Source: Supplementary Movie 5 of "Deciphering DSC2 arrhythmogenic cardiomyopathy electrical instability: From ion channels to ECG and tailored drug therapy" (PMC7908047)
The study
The authors reprogrammed skin fibroblasts from a patient with this disease, who carries a heterozygous DSC2 missense variant (c.394C>T, p.Arg132Cys), into induced pluripotent stem cells, differentiated them into cardiomyocytes (hiPSC-CM), and compared their contraction, electrical activity and calcium handling with those of control hiPSC-CM, with and without antiarrhythmic drugs.

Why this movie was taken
It is the patient-specific example, paired with a control movie (Movie 4), for the video analysis of contraction. It shows an undissociated monolayer of patient hiPSC-CM at 60 days of differentiation, beating spontaneously; the caption mentions no drug. Single greyscale panel, with no fluorescent marker. According to the methods, such videos are phase contrast, 10× objective, 37 °C and 5% CO2, 30 frames per second; the 302 frames would then span about 10 s. No clock or scale bar is visible in the first and last frames.

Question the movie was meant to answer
How does the patient-derived monolayer move over time, in rate, extent, rhythm and coordination between areas of the field?

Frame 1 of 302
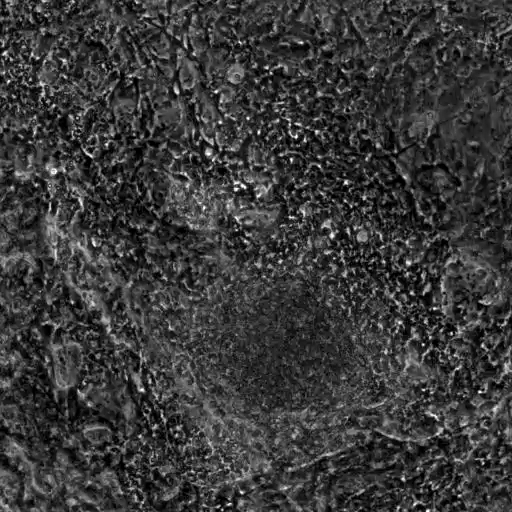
This is a continuous sheet of heart muscle cells made from the patient's reprogrammed fibroblasts. In such cells, pacemaker-like depolarisation fires an action potential, calcium enters and triggers further release from the sarcoplasmic reticulum, and myosin pulls on actin until calcium is pumped away and the cell relaxes. Gap junctions pass the excitation between neighbours, while desmosomes and adherens junctions carry the pull. DSC2 encodes desmocollin-2, a desmosomal cadherin, so the variant could weaken adhesion and, indirectly, electrical coupling or calcium handling. The film tests how this shows up in rate, extent, rhythm and coordination of beating; displacement reports mechanical output, not voltage or calcium.

At this moment the sheet is essentially confluent but uneven. Coarsely granular, crowded tissue fills much of the field, surrounding a finer-textured patch below the centre, and flatter, smoother areas lie toward one margin. Elongated strands, enlarged in the close-up, run obliquely through the sheet; they may be aligned myocytes, non-muscle cells or matrix, which phase contrast alone cannot separate. A few round, refractile bodies are probably loosely attached or dying cells. Such variation could make local motion differ even under one shared rhythm. A single frame cannot show whether the cells are contracted or relaxed, and no junctional defect is visible at this scale.

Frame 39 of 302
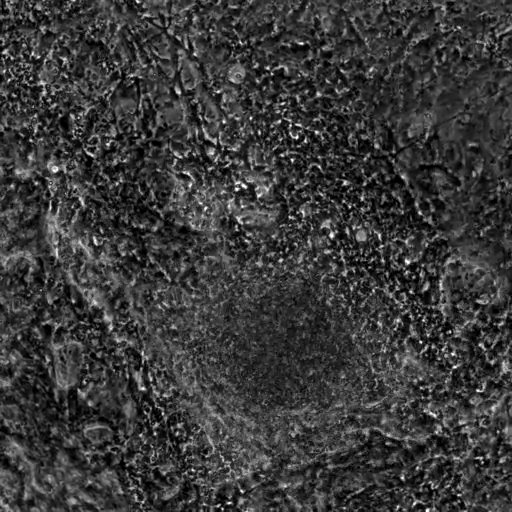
The sheet is beating fast and in runs. It relaxes over the first two frames, contracts three times about 3.5 frames apart, rests fully around frames 14–16, contracts five times, rests around frames 35–37, and is shortened again at frame 39. In each beat the tissue on the left moves inward and upward, that on the right moves inward, and the lower tissue moves up, so the whole field converges on an area above and right of the finer-textured patch. This convergence argues against stage drift and fits myosin shortening the cells and pulling on attached neighbours.

Each beat rises in one or two frames and starts to ease at once, as a calcium transient that is quickly removed would do. Within a run the sheet recovers only about two thirds of the way before the next pull, so calcium is probably still raised when the next excitation arrives. At 30 frames per second this would be about 500 beats per minute. Single human stem-cell-derived cardiomyocytes in other work beat 12–66 times per minute, with contraction alone taking 160–450 ms [PMC3984432], so the clip probably runs faster than real time and intervals are safer in frames. The upper tissue leads the lower by a fraction of a frame, which may reflect the direction of spread.

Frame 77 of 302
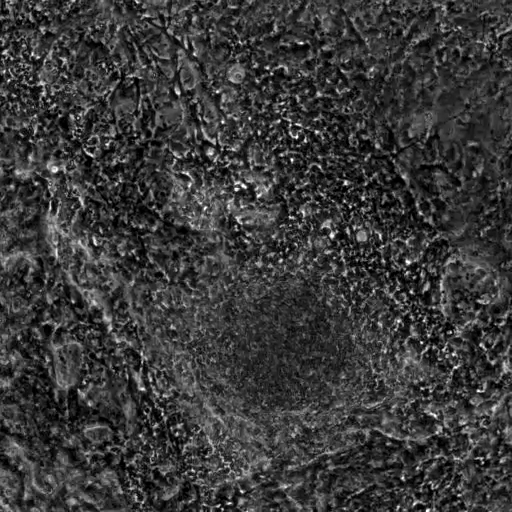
The sheet keeps beating in runs broken by short rests. The beat at frame 39 stands alone: the tissue is fully relaxed at frames 41–43, then contracts five times between about frames 45 and 60, relaxes fully at 62–63, and starts another run that has reached its fourth beat at frame 77, where the cells are shortened rather than at rest.

Beats within a run are still about 3.5 frames apart, while the gap across each rest is about 6–6.6 frames, a little less than two ordinary intervals. A pause therefore looks like one missing beat, or like a slower rhythm showing through between extra beats; motion alone cannot tell failed excitation from an absent trigger. During a pause the tissue settles by small, slowing movements to the same position each time, so calcium is probably pumped down and the crossbridges let go, and the stretched attachments recoil completely.

The beat starting the latest run shortens the sheet slightly further than the beats that follow. In 60-day human stem-cell-derived cardiomyocytes in other work, calcium release is modestly larger after a rest, probably because the sarcoplasmic reticulum has had time to refill and its release channels to recover [PMC6695920]. The left, right and lower tissue follow every beat.

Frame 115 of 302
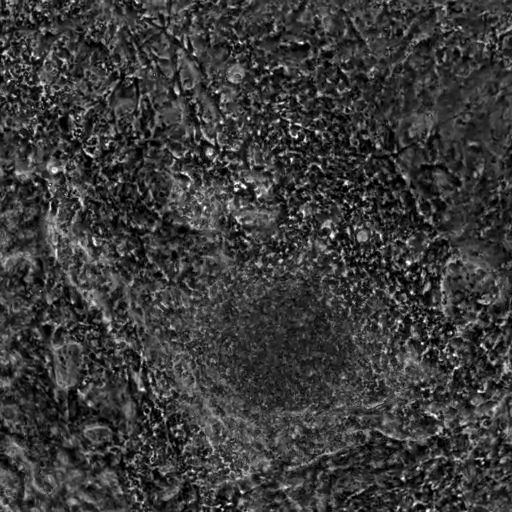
The sheet does not rest through this interval; it contracts nine times. It finishes its run of five at about frame 80, relaxes fully at frames 83–84, beats three times, relaxes again at 96–98, and beats five more times from frame 100 to 114. At frame 115 it is partway through relaxing from the last of these.

The spacing is unchanged, about 3.5 frames within a run and 6–6.5 frames across a rest. The rhythm is therefore irregular but not random: one short interval repeats, and a longer one interrupts it. A pacemaker that simply sped up and slowed down would be expected to give a spread of intervals rather than two separate values.

Within runs the tissue again gives up only about two thirds of its shortening before the next beat, so little of each cycle is left for full relaxation. In a heart such incomplete relaxation would limit filling; here it shows that the next excitation reaches cells that have regained excitability before their mechanics have recovered. The same pattern of convergence returns with each beat, so the same cells and attachments probably carry it, and no area drops out for a beat.

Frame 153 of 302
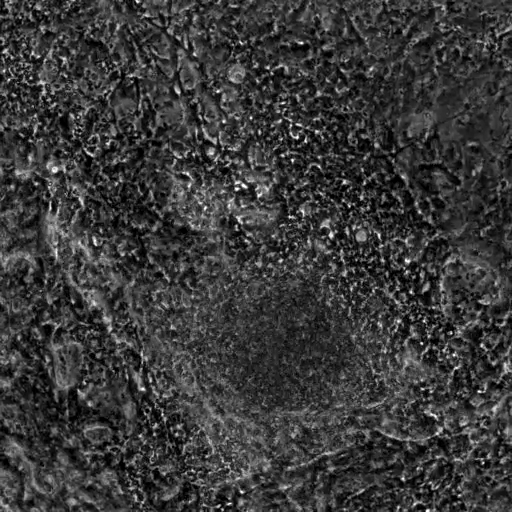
The sheet continues its broken rhythm: it relaxes fully at frames 116–118, beats five times, relaxes around frames 137–138, beats three times, relaxes at 151–152, and at frame 153 is already shortening again. Eight contractions are completed, and none is held; each reaches its peak and begins to ease within a frame or two.

The completed runs have held 3, 5, 1, 5, 5, 3, 5, 5 and 3 beats, always an odd number. That is unlikely to be chance and suggests pairing. One explanation is a slower basic rhythm, at roughly the pause interval, in which a basic beat may be followed by a single extra beat falling about halfway to the next one. Afterdepolarisations from calcium leak or prolonged repolarisation could supply such extras. Another is a fast source whose impulse fails only on alternate cycles, as when tissue has not recovered in time. Voltage and calcium would have to be recorded to choose between them.

The first beat after each rest is again slightly larger than the rest of its run, which fits fuller recovery of calcium stores. The upper tissue still starts to shorten, and lets go, slightly before the lower tissue, while all areas follow each beat.

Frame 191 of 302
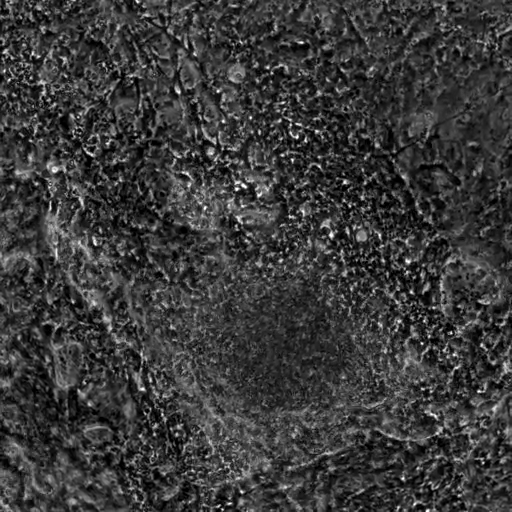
The sheet now shows the extremes of its rhythm. It beats three times, relaxes fully at frames 164–166, gives one isolated contraction at about frame 168, relaxes fully again at 170–172, and then starts its longest run so far, with a sixth beat rising at frame 191.

The isolated beat has a rest of about 6.5 frames on either side, whereas beats in the long run are about 3.5 frames apart. If there is a slower basic rhythm with extra beats placed between, this is what it would look like with the extras briefly absent and then present after every basic beat. If there is instead a fast source with intermittent block, two impulses in close succession failed and then several in a row got through.

The isolated beat moves the tissue as far as any other, so the pauses do not reflect failing contractile strength. It also eases within two or three frames, without a longer shortened state despite the preceding rest; sampling is too coarse to exclude a small change in duration. Across the long run each beat returns to nearly the same extent, with incomplete relaxation between, and no progressive weakening is seen.

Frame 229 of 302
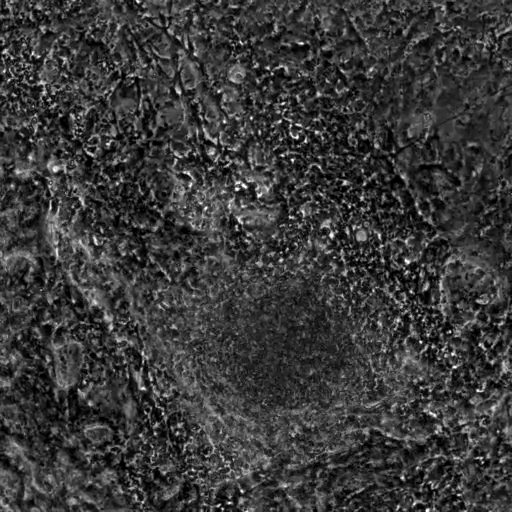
The sheet ends its long run after seven beats and falls back to shorter groups. It relaxes fully at frames 198–200, contracts once, relaxes fully at 204–206, beats five times, relaxes at 225–226, and by frame 229 has reached full shortening in the first beat of another run.

The interval within runs is still about 3.5 frames and that across rests about 6.2–6.6 frames, so the underlying timing has not quickened. What changes is how many short intervals follow one another before a long one intervenes. The counts remain odd, which again favours extra beats paired with a slower rhythm, or failure on alternate cycles, over simple acceleration of a pacemaker.

The contraction at frame 229, coming after a rest, is among the largest, as expected if calcium stores and release channels have recovered. Left, right and lower tissue converge together in every beat. The area near the convergence point, right of the middle, moves little and completes its shift early, then drifts the other way as the sheet releases; it may shorten and relax first and then be stretched by neighbours that are still contracted.

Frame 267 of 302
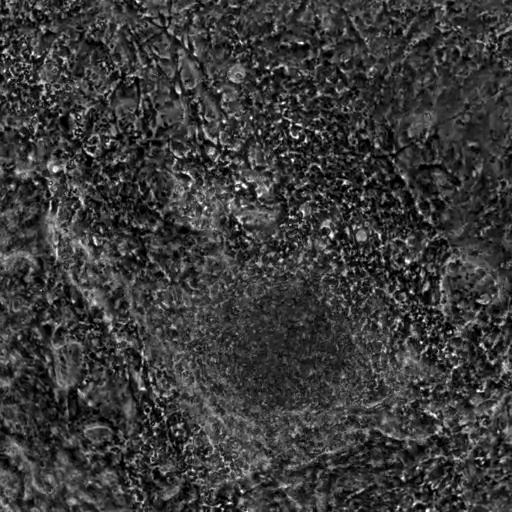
The sheet completes the run that frame 229 began, five beats in all, relaxes fully at frames 246–248, and then starts another long run whose sixth beat is at its peak at frame 267. Ten new contractions fit in this interval.

In the long run the beats are evenly spaced, about 3.5–3.6 frames apart, without drifting faster or slower. Such steadiness makes irregular, unrelated ectopic beats unlikely and points to a stable fast driver, to extra beats coupled to a basic rhythm at a fixed delay, or to excitation circling a fixed path. Motion cannot separate these.

Relaxation between the beats stays incomplete, while the extent of shortening holds up: a few peaks look smaller only because the frames fall on either side of them. Sarcoplasmic reticulum calcium release and crossbridge cycling therefore probably keep pace with the fast rhythm, although calcium is not visible. No area loses a beat, so electrical coupling at this scale still carries each excitation across the field, and nothing visibly detaches.

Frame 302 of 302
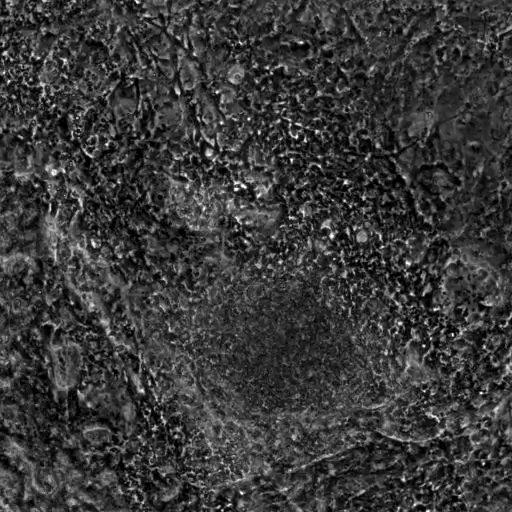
The sheet finishes one long run and makes another. The seventh beat of the earlier run comes at about frame 271, the tissue relaxes fully at 273–275, then it contracts seven times between about frames 277 and 298 and ends fully relaxed at frames 301–302.

Two seven-beat runs in succession mean that rests have become rarer, but beats are still about 3.5 frames apart, as in the first run, and the last rest, at about 6.8 frames from beat to beat, is no shorter than the earlier ones. The cells' fast interval is therefore stable over the film; only the grouping varies. With so few runs, the trend toward longer ones could be chance.

The first beat after the rest is again slightly the largest, and the sheet returns at the end to almost the same resting position as at the start, so its attachments behave elastically and no lasting contracture or tear develops. Main regions follow every beat. A defect in the rhythm, rather than in contractile strength or visible cohesion, is what this film shows most clearly; whether the DSC2 variant causes it cannot be read from one culture.

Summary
This patient heart muscle sheet beats fast and irregularly, in runs separated by short rests. In each beat spontaneous excitation probably spreads through gap junctions and raises calcium, myosin shortens the cells, and the whole field converges on an area above and right of the finer-textured patch. About 71 contractions occur in 302 frames. Within a run they are about 3.5 frames apart and the sheet recovers only about two thirds of the way; across a rest the gap is about 6.4 frames and the tissue relaxes fully. The interval within runs does not change from start to end, and by the last frame the sheet is back at its resting position.

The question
The movie answers most of it. Rhythm: two recurring intervals, one short and one nearly twice as long, so beating is irregular but patterned, with runs of 1, 3, 5 or 7 beats. Rate: the average is one beat per 4.2 frames. At 30 frames per second that would be about 420 per minute, and the control movie would beat at about 230. Single human stem-cell-derived cardiomyocytes in other work beat 12–66 times per minute, with contraction alone taking 160–450 ms [PMC3984432], so both clips probably play faster than real time and the absolute rate is unknown. If both have the same time base, this sheet beats almost twice as often as the control, which beats once per 7.9 frames, with nearly even spacing and full relaxation after every beat. Extent: peak displacement differs between areas, from about 0.1% to 0.8% of the field width, but is nearly the same from beat to beat. Coordination: main areas follow every beat, with no dropout or detachment; the upper tissue leads the lower by a fraction of a frame in both shortening and release. One patient culture and one control culture cannot tie any of this to DSC2.

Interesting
First, all 17 runs contain an odd number of beats. A slower basic rhythm with one extra beat between some of its beats would produce this, as would a fast driver whose impulse fails only on alternate cycles. The counts are well supported, the cause is a guess. Simultaneous voltage and calcium recording, with ryanodine receptor stabilisation or pacemaker-current block, could separate triggered extra beats from block.

Second, the beat after a rest tends to shorten the sheet a few percent further than later beats in the run. In 60-day human stem-cell-derived cardiomyocytes in other work, calcium release is modestly larger after a rest [PMC6695920], so refilled stores are a likely explanation. Confidence is moderate, because frames often miss the exact peak. Pacing with set pauses and a calcium dye would test it.

Third, tissue near the convergence point completes its small shift early and moves the opposite way during release, while the upper tissue relaxes before the lower. Cells there may contract and let go first and then be stretched by neighbours still shortened. The order recurs in every onset and release that could be measured, but it is shorter than one frame and camera readout could contribute. High-speed displacement mapping with a voltage dye would show where excitation starts and whether uneven relaxation follows weak coupling.

